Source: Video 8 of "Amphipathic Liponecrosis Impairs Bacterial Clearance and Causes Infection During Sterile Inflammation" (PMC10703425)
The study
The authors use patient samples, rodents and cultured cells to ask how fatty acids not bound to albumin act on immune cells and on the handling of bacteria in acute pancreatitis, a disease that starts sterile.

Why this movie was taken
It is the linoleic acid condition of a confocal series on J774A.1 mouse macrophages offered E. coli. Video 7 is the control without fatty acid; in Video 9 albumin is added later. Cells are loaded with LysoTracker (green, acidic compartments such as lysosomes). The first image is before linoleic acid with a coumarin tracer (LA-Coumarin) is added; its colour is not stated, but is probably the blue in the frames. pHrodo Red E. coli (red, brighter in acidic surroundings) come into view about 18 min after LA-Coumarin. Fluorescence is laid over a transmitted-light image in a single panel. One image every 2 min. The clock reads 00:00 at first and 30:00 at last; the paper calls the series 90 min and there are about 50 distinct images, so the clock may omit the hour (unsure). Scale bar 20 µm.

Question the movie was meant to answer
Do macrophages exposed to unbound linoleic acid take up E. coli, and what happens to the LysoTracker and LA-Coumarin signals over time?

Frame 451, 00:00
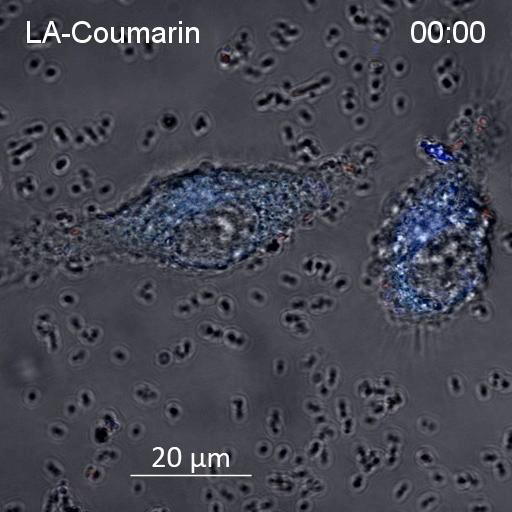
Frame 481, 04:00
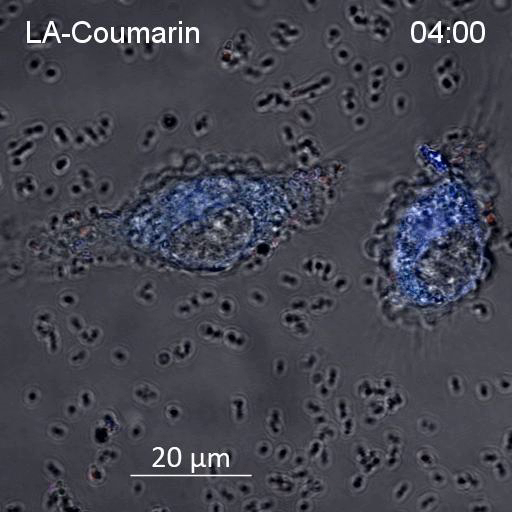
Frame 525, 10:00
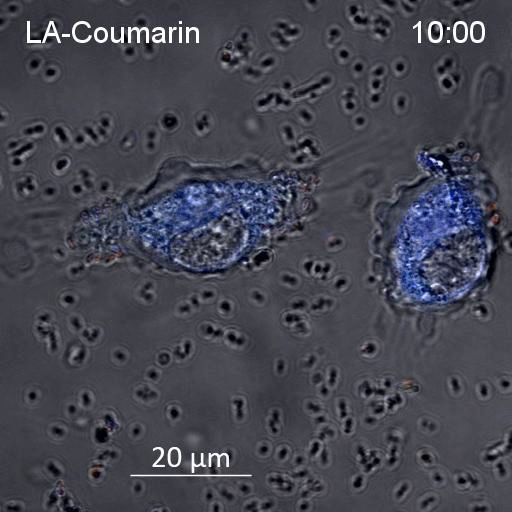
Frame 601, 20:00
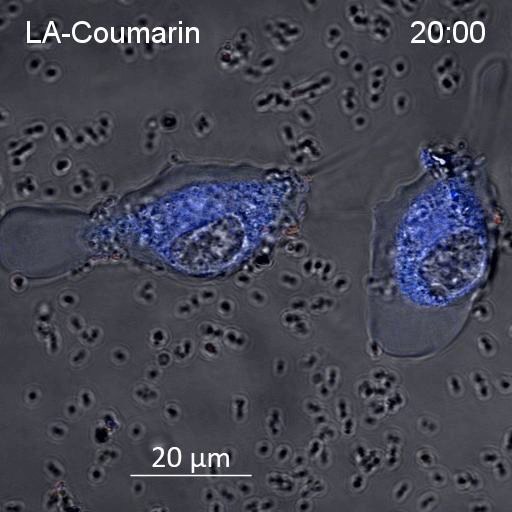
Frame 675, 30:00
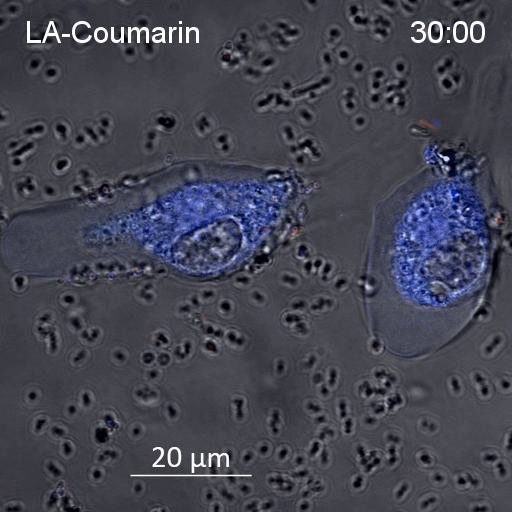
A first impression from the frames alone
Balloons refill the footprint the cells had just vacated. Seen: the right-hand cell draws up its lower end from about 54 min, and its clear sac later extends over nearly the same ground, ending near the former tip. The left-hand sac lies along the track of that cell's withdrawn tapering process, and a thin closed-ended tube stands where the right-hand cell's upper process once ran. Known: retracting cells can leave membrane anchored to the substrate as retraction fibres. Inference: the apparent retraction may partly have been cytoplasm and cortex shrinking inside a plasma membrane that stayed pinned, so ballooning re-inflates an emptied sleeve. Past adhesions, not only weak cortex, would then set where lytic balloons form. The notes treat retraction and ballooning as separate events. Alternatively the sacs grew there because that direction was free.

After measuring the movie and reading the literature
Dying macrophages' bubbles swell over abandoned ground
Two macrophages shrinking under unbound linoleic acid left fine strands on the glass, and large clear bubbles then swelled over three of the four places they had withdrawn from, one of them plainly starting about 6 micrometres away from the cell body.

The first reader saw clear balloons refill ground that two dying macrophages had just left. This is partly right. The cells withdraw from four zones between about 50 and 66 minutes, and a sac or tube later stands on three of them. A test added on review went against a general rule: in the left cell the directions of withdrawal and ballooning do not match beyond chance (r = 0.27, 12% of rotations as good), its right end withdrew without an attached sac, and clear rims also formed where it had not withdrawn.

The right cell fits better. Fine strands remain below it as its edge rises, and the final sac ends where they ended. With its upper tube counted, r is 0.89 and 88% of vacated ground is covered, but that assumes the tube reaches the body. Without the tube, r is 0.49, 3% of rotations do as well, and coverage is 43%. The outlines are hand-drawn, and the sac overshoots by 3-4 um.

The strongest observation is one event. At 66 minutes only strands mark the withdrawn upper process. By 68 minutes a closed ring about 5 um wide lies on them, about 6 um from the cell, and then lengthens along the old track. A bulb at the left cell looks similar at 70 minutes and meets the body at 78, but the frame edge cuts it, and faint dye enters it from about 76 minutes, before visible contact. The lower sac began touching the body. So one of three sacs plainly began detached.

Seen: strands, ring, growth along the track. Untested: what drives the swelling, whether strands supply it, and whether adhesion decides position. No membrane marker or z-stack exists, so a bleb outside the focal plane remains possible. I favour swelling of membrane left on strands, added to ordinary blebbing, at about 50%; ordinary blebbing alone is the main rival.

In the Video 7 control one cell clearly retracts, leaves strands and makes no sac. Video 9 with albumin shows none, but nothing there retracts comparably. No second long linoleic acid movie exists, so everything rests on two cells.

Figure 3G shows this field but marks only uneaten bacteria; the passages and supplements searched do not describe sacs. The nearest paper, PMC12528690, shows apoptotic cells leaving anchored membrane that rounds into small vesicles; PMC11900186 shows strands bulging in dilute medium. What may be new is a large lytic balloon starting on strands, seen plainly once.

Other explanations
1. Ordinary lytic blebs growing from the body into free space (about 25%). For: blebs ring both bodies from about 64 min, clear rims lie off vacated ground, the left cell fails the direction test, the lower vesicle touches the body, sacs overshoot. Against: the upper ring arises about 6 um away.

2. One intact membrane sleeve stays pinned and is refilled (about 12%). For: 84% of the left end's vacated ground is covered and a line at its upper border is visible at 72-74 min. Against: separate fibres and a discrete ring first.

3. Blebs above the focal plane or joined off-screen (about 10%). For: rings are blurred, the left bulb is cut by the frame, and its dye rises before visible contact. Against: the upper capsule lengthens in place along fibres.

4. Drift, splice, display artefact or debris (about 3%). Against: drift about 1 px or less; rings enlarge in place.

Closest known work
PMC12528690 (passages opened), nearest: apoptotic cells retract and leave anchored, actin-rich membrane (FOOD) that rounds into vesicles of about 2 um, ROCK1-dependent. Same: a dying cell's retraction leaves membrane that becomes vesicular. Differs: apoptosis, many small separate vesicles; here few large clear sacs around a lytic body.

PMC11900186 (passages opened): hypotonic medium makes micron-scale bulges on retraction fibres, over 80% at junctions, gone after 3-5 min. Same: fibres swell. Differs: living cells, small and transient, no large sac or death.

PMC9950420 (passages opened): tension-driven fibre swellings precede migrasomes, up to several microns. Differs: no death.

PMC11433784 (abstract only): macrophages in pyroptosis swell with large bubbles; the abstract does not mention footprint.

Left as new: a large terminal balloon that starts on fibres and lies on the old track, seen plainly once. Ten searches did not find it.

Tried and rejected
Rejected: that balloons in general reproduce the footprint. The left cell failed (r = 0.27, 12% of rotations as good), its right end had no attached sac, and rims form off vacated ground. Rejected: r = 0.89 and 88% coverage as stand-alone evidence, because they include a tube drawn down to the body; without it r = 0.49 and coverage 43%. Rejected: r = 0.96, which left out the upper sector. Rejected: four synchronous detached rings; only 1 is plain. Per-spot contrast was not a usable ring detector: cell edges and bacteria dominate it, and a control spot also jumped. The dye did not prove fusion: the left sac's rise starts before visible contact and the upper tube is out of focus. Drift rejected as a cause.

